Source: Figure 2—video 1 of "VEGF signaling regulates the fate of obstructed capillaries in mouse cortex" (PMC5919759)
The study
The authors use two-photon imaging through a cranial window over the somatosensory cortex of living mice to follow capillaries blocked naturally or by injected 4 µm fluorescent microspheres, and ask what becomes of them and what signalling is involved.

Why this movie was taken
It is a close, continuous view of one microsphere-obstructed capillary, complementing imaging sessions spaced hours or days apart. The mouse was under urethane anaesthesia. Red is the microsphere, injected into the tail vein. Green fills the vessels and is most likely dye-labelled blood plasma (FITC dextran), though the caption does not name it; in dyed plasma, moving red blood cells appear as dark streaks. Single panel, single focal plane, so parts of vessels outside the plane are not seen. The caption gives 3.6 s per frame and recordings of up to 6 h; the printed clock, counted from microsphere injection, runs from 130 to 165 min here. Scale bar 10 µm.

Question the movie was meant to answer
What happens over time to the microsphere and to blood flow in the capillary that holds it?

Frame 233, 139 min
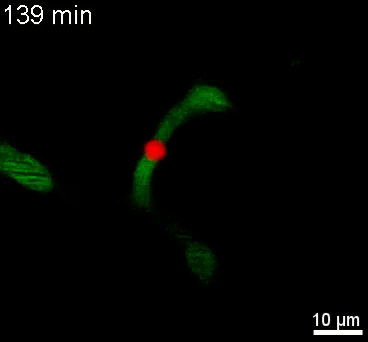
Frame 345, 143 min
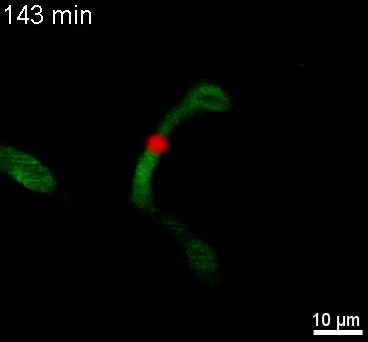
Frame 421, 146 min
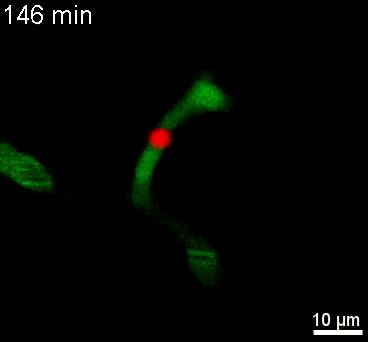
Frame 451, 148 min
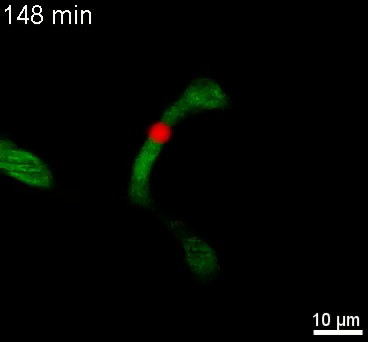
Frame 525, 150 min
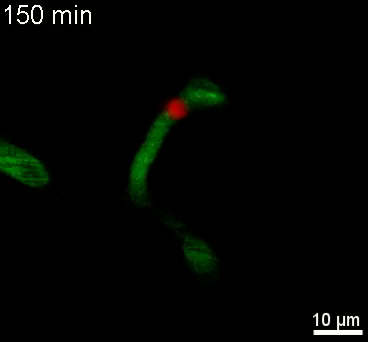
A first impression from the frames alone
The microsphere creeps with rising speed for minutes before it slides and washes out. Frames: the sphere holds its place until about 139 min. It then advances in submicrometre steps, faster after about 146-148 min, and slides several micrometres within a minute at 150 min, while the mouth and neighbouring vessel shift far less. Inference: the bound contact looks like a yielding or slowly failing one (glycocalyx compression, plasma lubrication, endothelial or pericyte relaxation), not a simple all-or-none release. If common, creep could predict imminent recanalization in an embolized capillary. Intermittent imaging hours apart would miss it.

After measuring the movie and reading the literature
A stuck bead creeps before washing out
In the one blocked mouse brain capillary filmed, the plastic bead did not pop loose all at once: it crept about 6 micrometres along the vessel over more than ten minutes, faster in the second half than the first, then slipped out in about half a minute and blood flow returned.

What cannot be tested comes first. This is one release in one capillary (1 of 1); the only other movie has no time axis, so neither repetition nor a blocked control exists. Pressure, wall tone and glycocalyx were not recorded. The idea that creep predicts reopening is therefore untested, and so is its cause.

What is seen is solid. A 4 µm bead blocks a curved capillary more than two hours after injection, then leaves, and red-cell streaks return at once. I tracked it in every available frame (alternate frames of the file) and removed motion of the vessel mouth. It was still from 130 to 135 min, moved barely if at all until 138.5, then advanced at 0.25, 0.37 and 0.76 µm/min in successive intervals and slipped at about 18 µm/min. Creep before the slip totals about 6 µm. A second landmark agrees. So does a measure needing no registration: the dyed column behind the bead gained about 5.6 µm while the one ahead lost about 5.3 µm. Drift or focus change cannot do that.

The first reader's wording needs narrowing. The bead sped up, but a slow phase followed by a faster one from about 145.5 min fits as well as continuous acceleration, and with one reference it nearly paused at 142.5-144.5 min. Discrete steps are not above noise, and the apparent start at 139 min is mostly a tissue shift.

The final slip began as the bead centre passed a slight neck, about 0.3 µm narrower than the lodging site in 12 to 14 of 14 one-minute windows. That is near the optical limit, and red-cell shadowing makes widths after release unreliable further back, where an even smaller value is read. If the neck is real, speeding up while entering it suggests a yielding contact or rising pressure. The lumen ahead did not widen first, which argues against relaxation of the whole segment, not against relaxation at the bead. Two tissue shifts coincide with small advances. Laser effects have no control.

The paper calls the event extrusion and leaves its mechanism open. Its other bead figures use intervals of hours to days. Figure 2E shows a bead displaced along a still-blocked capillary that later reopened by angiophagy, so motion need not mean washout. Motion toward a nearby open mouth does fit the paper's one predictor, distance to flow. The follow-up says it did not observe recanalization in real time. Searches found no track of an embolus creeping before washout in brain, though closed papers could not be read. Threshold passage through constrictions is known physics. What is new is one time course.

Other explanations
1. Drift or focus change. Against: two landmarks agree, and the column behind lengthens as the one ahead shortens. For: bead flux falls from about 75k to 54k, so some axial change or bleaching occurs. 2%.
2. Vessel relaxation (pericyte or endothelium). Against: width ahead did not grow before arrival (+4 µm: 2.71 to 2.53; +8 µm: 2.96 to 2.78) and width behind stayed about 3.2 µm. Relaxation right at the bead is not excluded. 20%.
3. Rising pressure across the segment. For: it would speed the bead up without wall change, and a change of speed at about 145.5 min would suit a pressure change. Against: only unchanged width behind, which is weak. 20%.
4. Tissue jolts. For: 0.37 µm advance at the 138.5-139.5 shift and 0.85 µm across 147.3-148. Against: motion continues between shifts, the speed break is not at a shift, and correlation with landmark motion is only -0.29 and -0.40. 10% as trigger, under 5% as sole cause.
5. Heating or damage from repeated scanning. No unscanned control. 10% as contributor.
6. All-or-none release. Against: more than ten minutes of prior motion. The slip, about 25 times faster, is still a distinct final phase. 3%.
Contributors can combine.

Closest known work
Nearest opened: PMC5919759 (source): the same event, reported as extrusion. New here is only the time course before release, in 1 capillary.
PMC9204343 (opened, passages): same group and 4 µm beads; neural activity alters recanalization, with 12 h endpoints; states it does not show recanalization in real time or whether tone changed beforehand.
PMC7671188 (opened, passages): rat angiophagy; says small beads may clear by dislodgement. No dislodgement track in passages read.
PMC12421804 (opened, passages): 2025 review; lodged micro-emboli probably exert large shear because of the steep pressure gradient; mechanical analysis still needed. No bead kinematics in passages read.
PMC4657056 (opened, passages): soft microgels held in tapered microchannels pass above a threshold pressure. Same force-balance idea; differs in soft particle, rigid wall, no vessel.
PMC11979061 (opened, passages): 10 µm beads raise pericyte alpha-SMA nearby in fixed tissue, which does not favour relaxation; no live motion in passages read.
PMC10495839 (abstract only): capillary stall dynamics, not bead motion.
Closed-access work (Lam 2010, Grutzendler 2014) was not readable here.

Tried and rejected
Continuous acceleration as the only fit: two constant speeds do as well or better. Discrete steps: not above noise. One log-to-failure curve for creep: fits worse (16.5) than a quadratic from 135.1 min (3.2) or an exponential (4.1). Dilation ahead of the bead: not seen. Left-vessel x and lower-bulb y as references: pinned by image edge or crop. Fall of green after release as narrowing: not used, because red cells shadow the dye and overall brightness changes near 156 min. Other movie as repeat or control: no time axis.

